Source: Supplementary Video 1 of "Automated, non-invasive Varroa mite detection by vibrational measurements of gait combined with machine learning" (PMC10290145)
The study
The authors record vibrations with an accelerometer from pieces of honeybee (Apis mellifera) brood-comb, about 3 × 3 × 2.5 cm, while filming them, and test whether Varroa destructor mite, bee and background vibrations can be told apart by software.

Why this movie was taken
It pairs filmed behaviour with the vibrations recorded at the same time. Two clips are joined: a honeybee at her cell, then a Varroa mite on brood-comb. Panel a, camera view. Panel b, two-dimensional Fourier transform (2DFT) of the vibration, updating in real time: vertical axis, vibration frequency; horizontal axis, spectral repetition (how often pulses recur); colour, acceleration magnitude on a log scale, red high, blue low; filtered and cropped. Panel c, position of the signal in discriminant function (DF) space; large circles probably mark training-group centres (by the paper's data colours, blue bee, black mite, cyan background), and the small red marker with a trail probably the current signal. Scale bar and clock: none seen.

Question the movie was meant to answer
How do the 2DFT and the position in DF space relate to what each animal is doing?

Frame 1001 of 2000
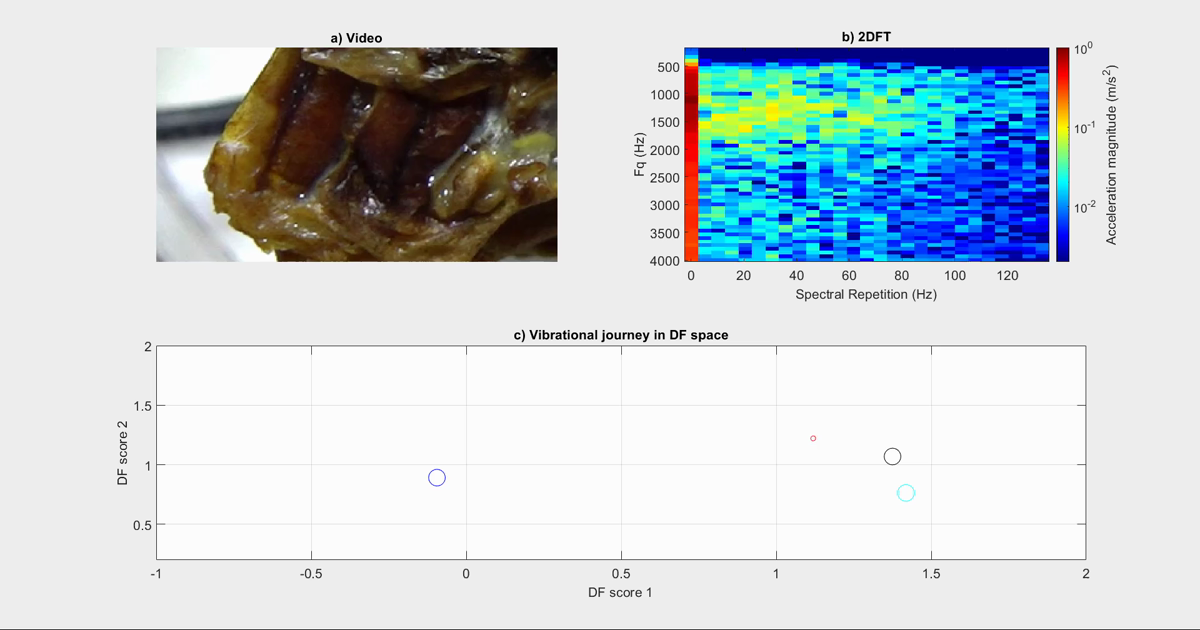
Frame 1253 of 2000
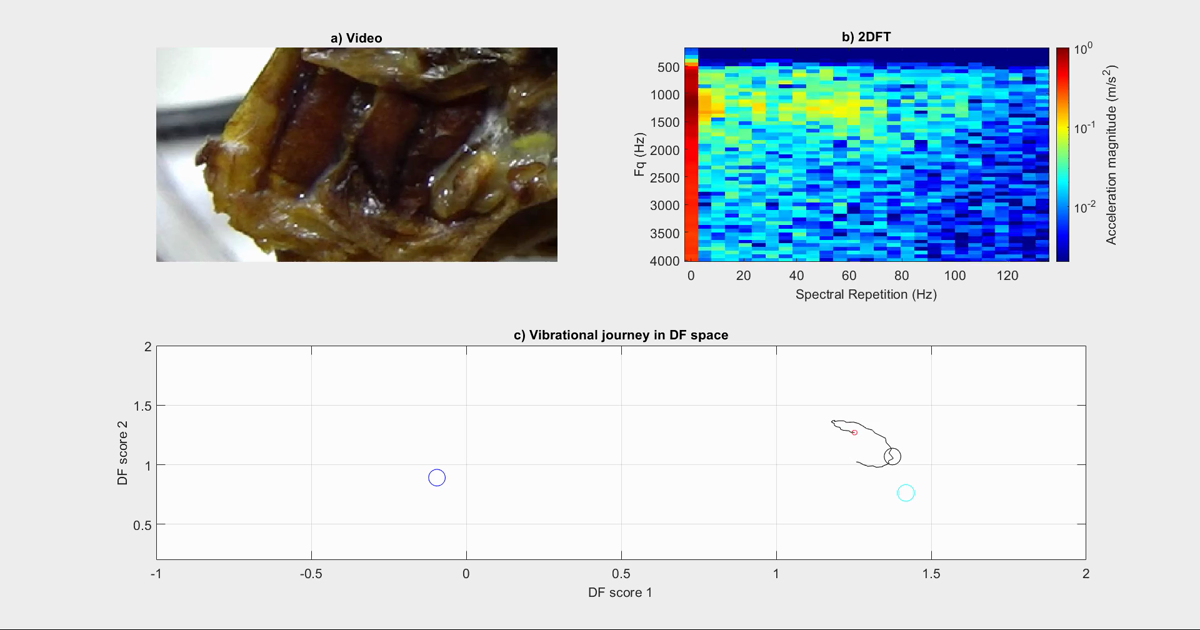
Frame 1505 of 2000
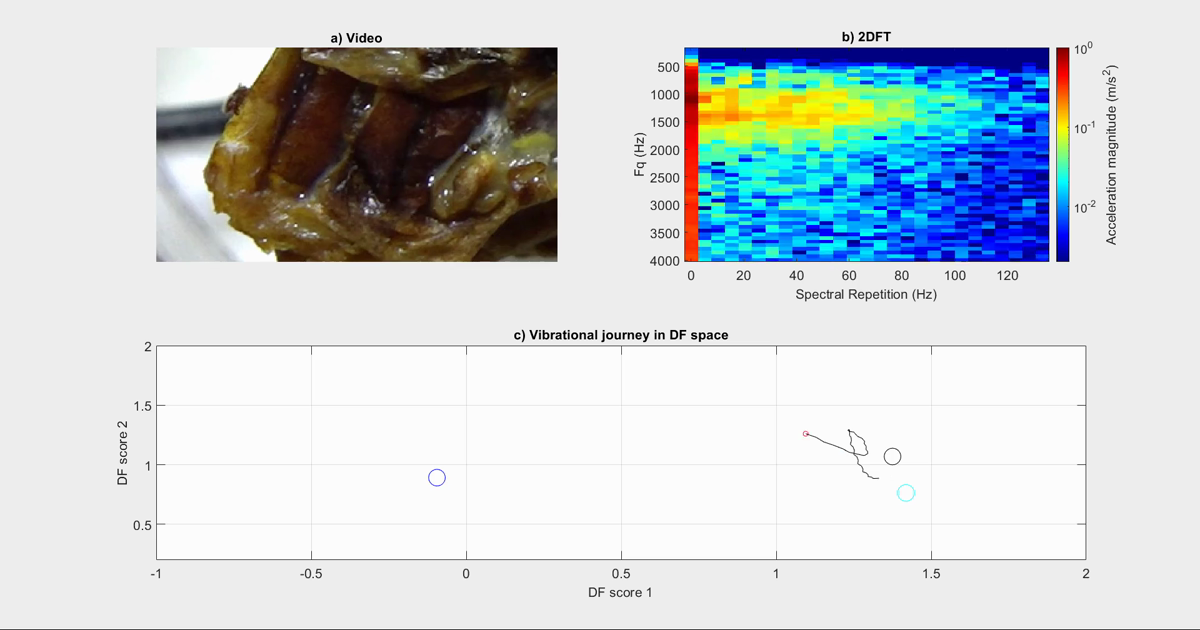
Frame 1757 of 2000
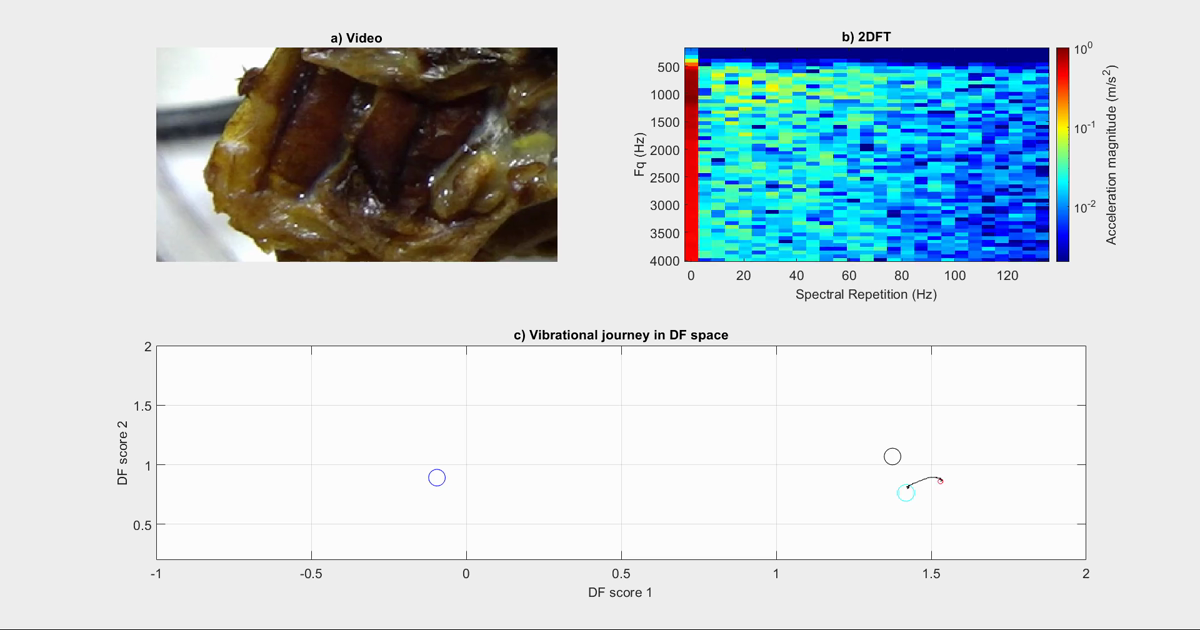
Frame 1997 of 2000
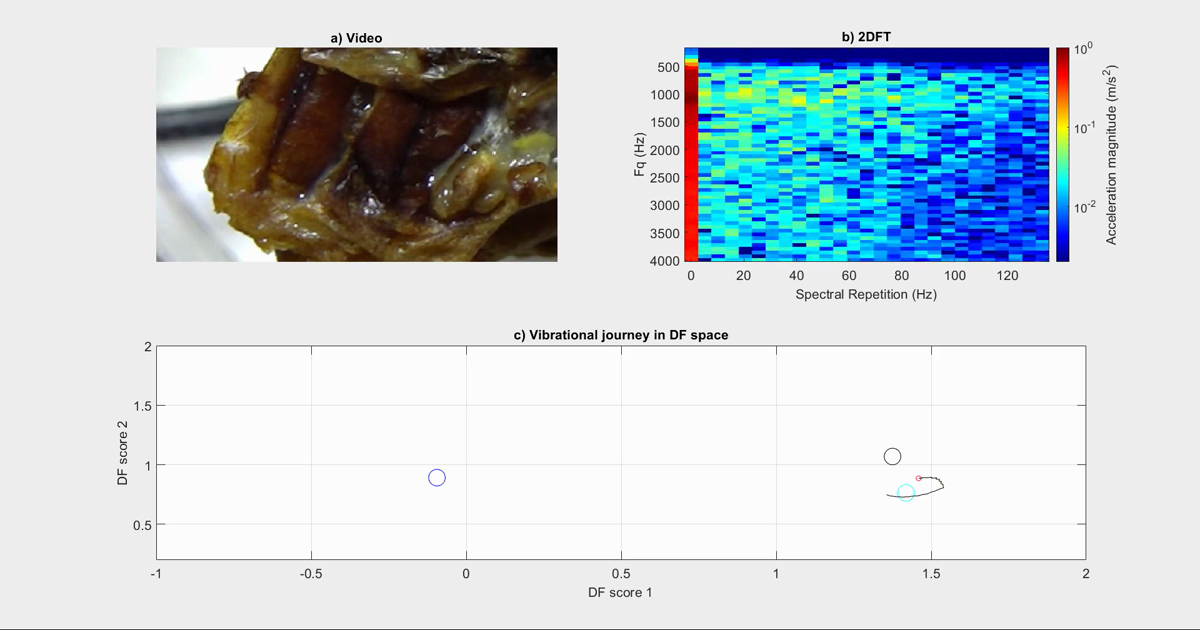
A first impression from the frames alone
The mite keeps stepping but the comb reads as empty. Seen: the mite still changes posture and gains a little height around frames 1597-1654, yet the fluctuating vibration is faint and diffuse and the DF marker sits beside the presumed background centre. The frame 1426 lull, also during the climb, shows the same effect less strongly. Earlier steps on the same wall produced clear 900-1700 Hz bouts. Inference: most footfalls are mechanically quiet, and only occasional events (a pad peeling abruptly, a slip, a claw catching) excite the comb. The signal would then report gait irregularity or adhesion release rather than walking. A slower gait, softer wax or poorer coupling near the cut edge could also explain it.

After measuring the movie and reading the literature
Slow mite steps barely shake the comb
In one stretch of one film, a Varroa mite creeping up a comb wall made vibrations only slightly above its resting level, so the software placed it near "background"; the cause is untested, and the paper already says that mite steps vary in strength and that some go undetected.

The cause of the quiet stretch cannot be settled here: foot contacts are not resolved and there are no calibration taps. What can be checked is whether a moving mite reads near background. In one mite, once, it does.

The mite climbs the outer wall of a brood cell, slows near the top, then stands still. Between frames 1570 and 1711 it advanced 14 px, and its leg and body motion (8.0) was four to five times its rest value (visible). Yet the 700-1800 Hz fluctuation was 0.033, close to the rests (0.028-0.032) and far below a bout shortly before (0.086). The marker was nearer background than mite in 4 of 4 blocks of this stretch, 0 of 16 climb blocks and 5 of 5 rest blocks.

The comb was not silent. The vibration ratio exceeded the highest rest block in 3 of 4 blocks, or 4 of 4 once the panel's lead of about 16 frames is allowed for; it would be 1 of 4 if the panel trailed the video instead.

The mite was also slow, 0.12 px/frame against 0.19-0.34 through most of the climb, and across moving and resting periods vibration follows speed (rho 0.75). A speed regression leaves the stretch only 0.11-0.18 log units low, within the scatter of 0.28-0.29. But slow speed alone is not enough. Within the climb the correlation is near zero (0.04-0.23), and one block with a nearly still mite vibrated strongly (ratio 4.0-4.8). Speed-matched comparisons also lean low, on few samples. Unequal pulse strength must contribute. In Video 2 a mite walking at one speed gives near-floor readings in frames 590-740 and strong ones in 800-850, though distance from the sensor affects that clip.

The proposed mechanism, that only peeling, slipping or a catching claw excites the comb, is compatible but untested. Poorer coupling near the edge also remains possible: wall height does not improve the fit, but the later movements there were weak too.

The paper anticipates the general result. It says mites "will not produce vibrations at a consistent strength" and that some pulses go undetected, scales signal strength away, shows adjoining mite and background clusters and finds 61-62% of mite-recording points in the background mask. What remains is a single example that departs from the video legend, which ties the background position to a stationary mite. The caution for readers of this video: a marker at background does not prove a motionless mite. It is not a new biological finding.

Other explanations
1. Only irregular events (pad peeling, slip, claw catch) excite the comb. For: within the climb vibration is nearly unrelated to speed (0.12) or leg motion (-0.04); a few bouts (about frames 1378, 1484, 1515) dominate; strong vibration with a nearly still mite around 1239-1266. Against: weak energy persists in 3-4 of 4 window blocks at the favoured lags, and vibration tracks moving versus resting. No contact event was seen. About 15%.

2. Poorer coupling or softer wax at the upper wall. For: in Video 2 the 3.1 kHz ratio falls with distance from the sensor (rho -0.59; -0.50 with speed held); all window residuals are negative; late movements at the same site are also modest (ratios 2.2-3.1). Against: height does not improve the regression; a twitch near 1872 at the same site was detected (0.044); the strongest bout, near 1515, was within about 7-21 px of the window's positions. About 20%.

3. Panel misalignment. A lag of about 16 frames exists, but motion lasts until about 1715, so shifting does not remove the quiet stretch; it raises the blocks above rest to 4 of 4. About 5% as full cause.

4. Unloaded legs moving, including raised forelegs. The body did advance 14 px. About 5% as full cause.

The remaining 5% is unspecified.

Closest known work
PMC10290145 (source, opened) is the nearest: same phenomenon in general terms, inconsistent pulse strength and undetected steps. Left as new: one frame-matched example, with numbers, that departs from the video legend. It credits the point to its reference 44 (Hall et al., 2021), which three searches did not find in the openly licensed collection; not opened.

PMC13288082 (passages opened): beetle, larva and caterpillar footsteps on leaves differ in amplitude and timing; each pulse is read as a contact event that may encode speed and gait. Different animals; the passages show no undetected-step analysis.

PMC12672789 (passages opened): high-speed video of walking and arolium attachment in a mesostigmatid mite larva; bears on the peeling idea, but the matched passages show no vibration measurement.

PMC5046945 (abstract opening only): peeling of climbing pads; no vibration in the opening shown.

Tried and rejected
Drift, duplicated frames and whole-panel refresh spikes (near 1253, 1501, 1753) as the source of motion: rejected. Lag as full cause: rejected. Wall height as added predictor: no improvement. First segmentation was disturbed by the dark tube near frames 1380-1450; replaced by a colour version. "Reads as empty" in the strict sense: rejected at lags 0-24, but it would stand if panel b trailed the video. "Slower speed alone": weakened by the block from frame 1239 and by near-zero correlation within the climb. Video 2 speed-vibration link: nearly vanishes once distance is held (partial 0.15), and the 500 Hz band goes slightly the other way (-0.32 at zero lag). Peel or slip scoring and tap calibration: not possible with these movies.

